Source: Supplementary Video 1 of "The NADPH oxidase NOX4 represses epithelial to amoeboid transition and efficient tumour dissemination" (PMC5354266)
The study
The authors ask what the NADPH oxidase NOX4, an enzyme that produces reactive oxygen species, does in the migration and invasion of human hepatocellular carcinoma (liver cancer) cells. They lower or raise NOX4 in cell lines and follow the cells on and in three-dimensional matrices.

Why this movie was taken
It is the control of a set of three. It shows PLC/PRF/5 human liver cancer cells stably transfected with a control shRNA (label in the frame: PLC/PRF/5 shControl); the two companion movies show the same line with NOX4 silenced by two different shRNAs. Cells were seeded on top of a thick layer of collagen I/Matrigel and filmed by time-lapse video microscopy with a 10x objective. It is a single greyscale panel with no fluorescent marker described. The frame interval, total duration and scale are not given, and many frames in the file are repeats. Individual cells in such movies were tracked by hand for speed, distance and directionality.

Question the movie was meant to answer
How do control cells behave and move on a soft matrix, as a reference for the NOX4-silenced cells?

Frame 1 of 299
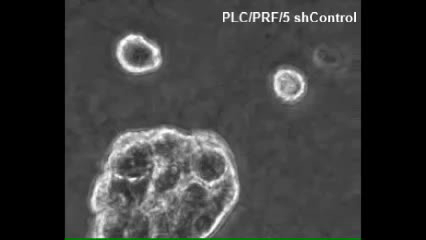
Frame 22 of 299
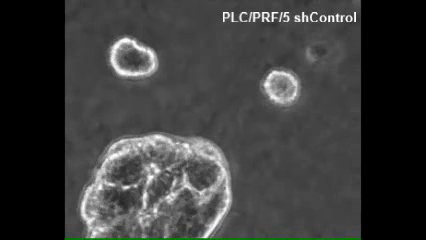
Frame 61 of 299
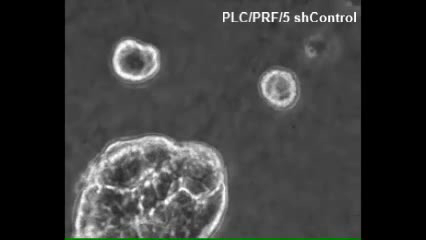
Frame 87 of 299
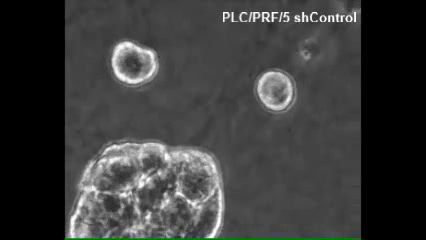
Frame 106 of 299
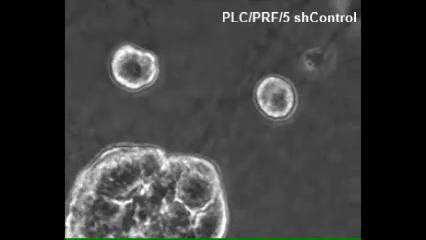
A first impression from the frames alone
The uneven drift resembles a simple shear of the gel, and the dark matrix lines lie near its stretch axis. Seen, by eye from the contact sheets: the dented body, rounder body and small dark body all shift sideways by about the same amount. Their movement toward the island side is graded across the field: largest for the dented body (about 74 px), intermediate for the island's upper edge (about 54) and the rounder body (about 30), smallest for the small dark body (about 16). The line joining the two lone bodies turns by roughly 14 degrees while its length barely changes. The spacing of the rounder and small bodies, which lies obliquely, grows by roughly 15%. Rigid rotation should have shortened the sideways spacing of that second pair, and it does not, so shear fits better. Inference: such a shear stretches the gel along the diagonal from the island toward the corner cluster, the direction in which the dark lines run. The lone bodies may therefore act as passive strain markers of a matrix deformed by the clusters. The fit is not perfect: between frames 127 and 299 the dented body also moves sideways more than the others.

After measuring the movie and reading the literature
Shearing gel carries lone cells along
In this one control movie the soft gel under the liver cancer cells slowly shears, and the net movement of all three tracked lone bodies is mostly or wholly movement of the gel around them.

The first reader suggested that lone bodies in this control movie mark a sheared gel. I measured the gel itself.

What cannot be tested comes first. There are no beads, cell-free region or myosin inhibitor, so the cause of the deformation is inferred. A model with pulls at the island and corner cluster did not beat a plain affine fit.

The file holds about 100 unique images. All three lone bodies shift about 32 px left but move down by 59, 26 and 9 px. The gradient is real; the reader's pixel values were too large, and the growing gap between the rounder and small bodies is mostly early, when the small body is ill-defined.

With cells masked, gel texture can be followed. Its downward motion falls from left to right by about 17 px per 100 px, with no clear opposite gradient, a slight sideways shortening and about 3% area loss: close to simple shear, stretches 1.09 and 0.885. The result survives changes of lag and region, and imposed warps are recovered. Local tracks agree, and translation or rotation with scaling fit worse, although 5 px of non-uniform residual remains. Drift or rotation alone is rejected; a part of the common shift may still be stage motion.

Two of three bodies stay within 6 px of their local gel. The dented body moves 18 px beyond its gel, although gel still supplies most of its travel. Calling all lone bodies passive strain markers is therefore too wide.

The stretch axis rises at 60 deg (46-71) and dark ridges lie at 63-65. Warping the opening images by the measured deformation gives nearly the final ridge order and angle; the mirror deformation gives the wrong angle. Across movies the rule is weak: the angle is close in SNU449 control and loosely in shNOX4#1, which has lines with little strain; it fails in shNOX4#2; SNU449+NOX4 has little strain and no lines. Lines could also be fibres recruited between the clusters.

The source passages, Figures 3 and 5 and the supplement text I saw describe manual tracking and no gel motion; other figures and the supplementary figure images were not seen. Passive dragging on contracting collagen is known and has been corrected for (PMC6478854), as is traction-aligned collagen (PMC3972096).

What remains is practical: in this one field, net movement of three of three lone bodies is largely gel motion. Gel also moved in the silenced movies, so whether the published comparison is affected is open and needs gel-corrected tracks.

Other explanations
1. Stage drift or registration only: 0.03. Against: gel gradient, and translation leaves 13.4 px rms. For: step jitter and part of the common shift (about -28,+30) may well be stage motion and cannot be separated, so net travel of the bodies is gel plus possible stage.
2. Dish or camera rotation only: 0.05. Rotation needs equal and opposite cross-gradients; measured sums -17 and -2. A 4 deg rotation plus pure strain is equivalent and not excluded.
3. Codec or edge artefact: 0.03. Replicated right columns excluded; same code gives little strain in SNU449+NOX4. The warp control did not include recompression.
4. Gel shrinkage, settling or detachment from outside the frame, not caused by these cells: 0.25. Not testable here. Halos change, so focus or gel height changes too.
5. Active migration: 0.05 for rounder and small bodies; about 0.4 for the dented body's extra 18 px, which could also be unresolved local gel strain.
6. Lines as fibres recruited between island and corner cluster (joining line about 48-55 deg, my estimate from coordinates): not separated from stretch by angle. shNOX4#1 gained order 0.12 to 0.27 with little affine strain, which favours local recruitment. The lines' mean angle was already 59 deg at low order at the start, which favours some earlier alignment.

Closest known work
Nearest: PMC6478854 (opened, passages): myofibroblasts deform collagen over about 1300 um; beads and macrophages are passively dragged, tracks corrected for dragging. Same: cells as passengers on deforming collagen. Left as new: only the case, lone liver-cancer bodies in a near-shear field read from gel texture.
PMC3972096 (opened, passages): MCF10A structures rotate collagen toward inferred traction. Same: alignment along pull. Differs: no lone-cell transport in passages read.
PMC11069407 (opened, passages): spheroids draw collagen inward, measured by PIV. Differs: embedded glioblastoma.
PMC11244807 (search abstract only): model of aligned bands joining cell clusters. PMC5635002 (search abstract only): traction remodels collagen irreversibly.

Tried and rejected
Attractor models: not better than affine. Rule that lines follow net strain: shNOX4#2 predicted 0.20 at 82 deg, seen 0.08 at 119; SNU449 control predicted 0.32 at 137, seen 0.19 at 128; mirror warp also raises order (main 0.18; shNOX4 movies as much as the true warp), so the warp test is informative in angle only where strain is large. Onset: shear accrues in all thirds (dv/dx -0.035, -0.057, -0.081) with the axis wandering 114-139 deg in image angle; line order rises gradually, no onset. Companion cells: one shNOX4#1 track jumped 24 px in a step and is probably a mistaken identity, another left the frame; SNU449 cell tracking stopped on an array error, not rerun. No physical speeds.

